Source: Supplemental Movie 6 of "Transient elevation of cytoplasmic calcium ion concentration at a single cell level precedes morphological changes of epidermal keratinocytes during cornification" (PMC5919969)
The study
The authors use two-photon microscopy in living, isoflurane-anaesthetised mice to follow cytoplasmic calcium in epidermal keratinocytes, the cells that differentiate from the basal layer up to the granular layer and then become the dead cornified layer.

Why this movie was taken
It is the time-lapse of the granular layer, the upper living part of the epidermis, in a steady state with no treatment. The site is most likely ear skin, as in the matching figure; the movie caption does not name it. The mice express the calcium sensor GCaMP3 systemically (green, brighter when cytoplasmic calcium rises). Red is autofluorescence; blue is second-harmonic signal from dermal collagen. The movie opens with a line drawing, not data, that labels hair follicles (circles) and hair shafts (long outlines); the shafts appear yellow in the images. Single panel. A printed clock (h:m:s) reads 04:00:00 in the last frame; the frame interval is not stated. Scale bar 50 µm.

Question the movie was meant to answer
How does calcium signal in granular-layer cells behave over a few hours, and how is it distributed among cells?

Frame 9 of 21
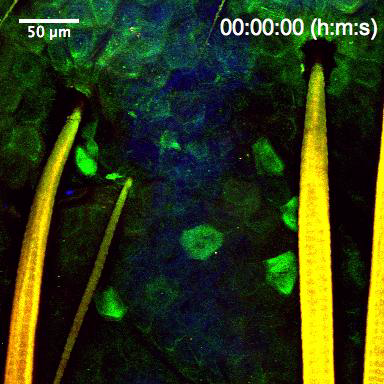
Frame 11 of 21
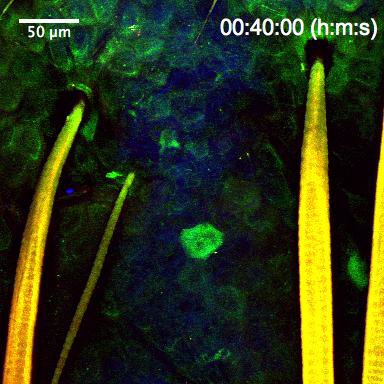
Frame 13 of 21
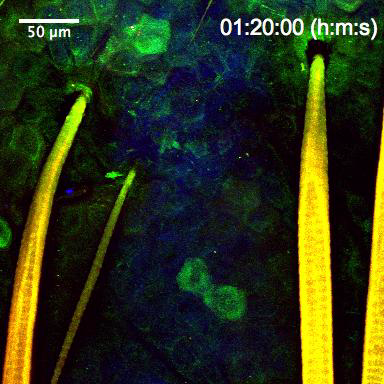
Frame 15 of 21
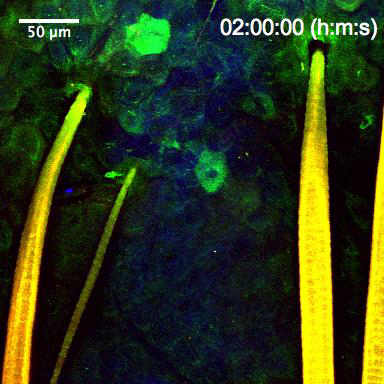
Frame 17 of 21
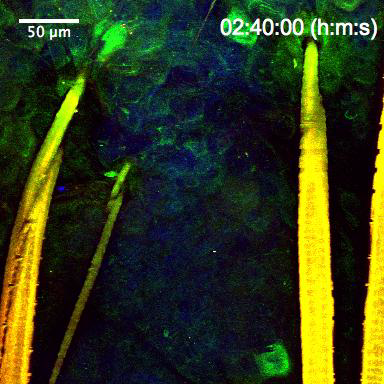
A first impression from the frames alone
The rate of one-off calcium episodes would replace the top granular tier in roughly a day. Seen: about 23 tracked episodes in 4 h, each about 40-80 min where both ends are visible, and no clear case of one granular cell lighting twice. From the scale bar the field is about 320 µm wide; allowing for hairs and cells 25-35 µm across, about 110 cells are exposed (rough estimate). At 4-6 episodes per hour each cell would fire once in about 19-27 h. Inference: if each episode is a single terminal event before cornification, the number of lit cells directly measures barrier production, and the few lit cells at any moment follow from an episode of about 1 h divided by a cycle of about a day. This is a quantitative reading the notes did not make.

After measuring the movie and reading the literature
Calcium flashes imply daily replacement of top skin cells
In one 4-hour movie of living mouse ear skin, 24 of roughly 115 top-layer living cells each lit up with calcium, a pace that would cover the whole layer in about a day, as the paper that made the movie already states (23.4 hours).

What could not be shown comes first. This movie has no death marker and lasts 4 h, so it cannot prove that each calcium episode is a cell's last. The absence of repeats looks persuasive but is weak: with random refiring, about 1.4 repeats would be expected and none seen about one time in five. No turnover measurement exists for the same skin.

What is seen: in one 320 µm field of ear skin, 24 full-size episodes occurred among an estimated 110-117 granular cells; 7 were already under way at the start, leaving 17 onsets in 4 h. That is one episode per cell per 26-27 h, with a counting range of about 16-47 h. Complete episodes last mostly 40-60 min. Automatic segmentation gave 25-44 objects depending on threshold, and 2.4-3.8% of area lit; an intensity rule alone was unspecific. Onsets were steady, 8 then 9, and lit area showed no trend. There was no clear repeat and one ambiguous site. Small one-frame rings were excluded: they match basal cells in Fig. 1d and Movie 1.

Why it probably is tier turnover: the authors report that 40 of 40 rises led to cornification and 64 of 64 cornifications followed a rise, and Figs 5 and 6 and Movie 7 show examples, mostly from fingertip or paw. Fig. 4 places the lit cell above the tight junctions. A separate tight-junction study uses a 24 h transit for the next tier in mouse ear, taken from older turnover data; this is a consistency check, not a test. Imaging-induced death remains open: the laser control covers only basal cells, and spikes there do rise at high power, though not near the power used. A constant effect would leave no trend.

The reader said this quantitative step had not been made. It had: the paper states that the rise would take place in the entire observed area in 23.4 h in ear and 4.7 h in fingertip, plots 20 cells of this same movie, and suggests that frequency might reflect turnover by site. My remaining addition is small: the published value matches 4 h x 117/20 (a guess at the method), which includes cells already lit; counting onsets gives about 26-33 h, not distinguishable within error. The finding is real in this one field, its meaning is likely but not proven here, and it is already in the source.

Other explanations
1. Repeating spikes in living granular cells: for, this movie cannot exclude it (chance of no repeat about 0.2 even under random refiring) and one ambiguous site; against, the authors' paired cornification. About 7%. 2. A subset fires while other cells cornify silently: against, 64 of 64 cornifying cells had a rise. About 3%. 3. Imaging raises the rate: for, the laser control covers only the basal layer, and its plot shows spike frequency rising at high power, though flat near the 38.8 mW used; against, no trend in lit area (Spearman -0.08 to 0.10, p at least 0.73) or onsets (8 then 9), but a constant elevation would not show as a trend. About 8%. 4. Focus or hair motion: explains some small frame-17 objects, not full-size cells lasting 2-3 frames. About 2%.

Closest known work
Nearest: PMC5919969 (opened, the source): same movie, same estimate (ear 23.4 h, finger 4.7 h), same turnover suggestion; no uncertainty and no independent turnover measure. PMC5127639 (opened at passages): mouse-ear SG2 transit of 24 h from Potten 1975; tight junctions, not calcium. PMC10744242 (opened at passages): SG1 death as about 60 min of high calcium, then acidification; no per-tier rate in the passages read. PMC7099034 (opened at passages): human epidermal equivalent; flattening frequency falls with filaggrin knockdown; no calcium-based turnover. Left as new: only an error range (about 16-47 h) and a counting caveat.

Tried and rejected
No-repeat as proof of a terminal event: rejected, underpowered. Pixel-run search: 778 of 20,346 lit pixels have two runs, mostly shared edges of neighbours. 1.5x-baseline rule alone: unspecific. Small one-frame rings as granular episodes: rejected, they match basal cells in size and shape. Scripted count of schematic cells: figure not available in the sandbox. Five searches showed no other calcium-based turnover estimate.

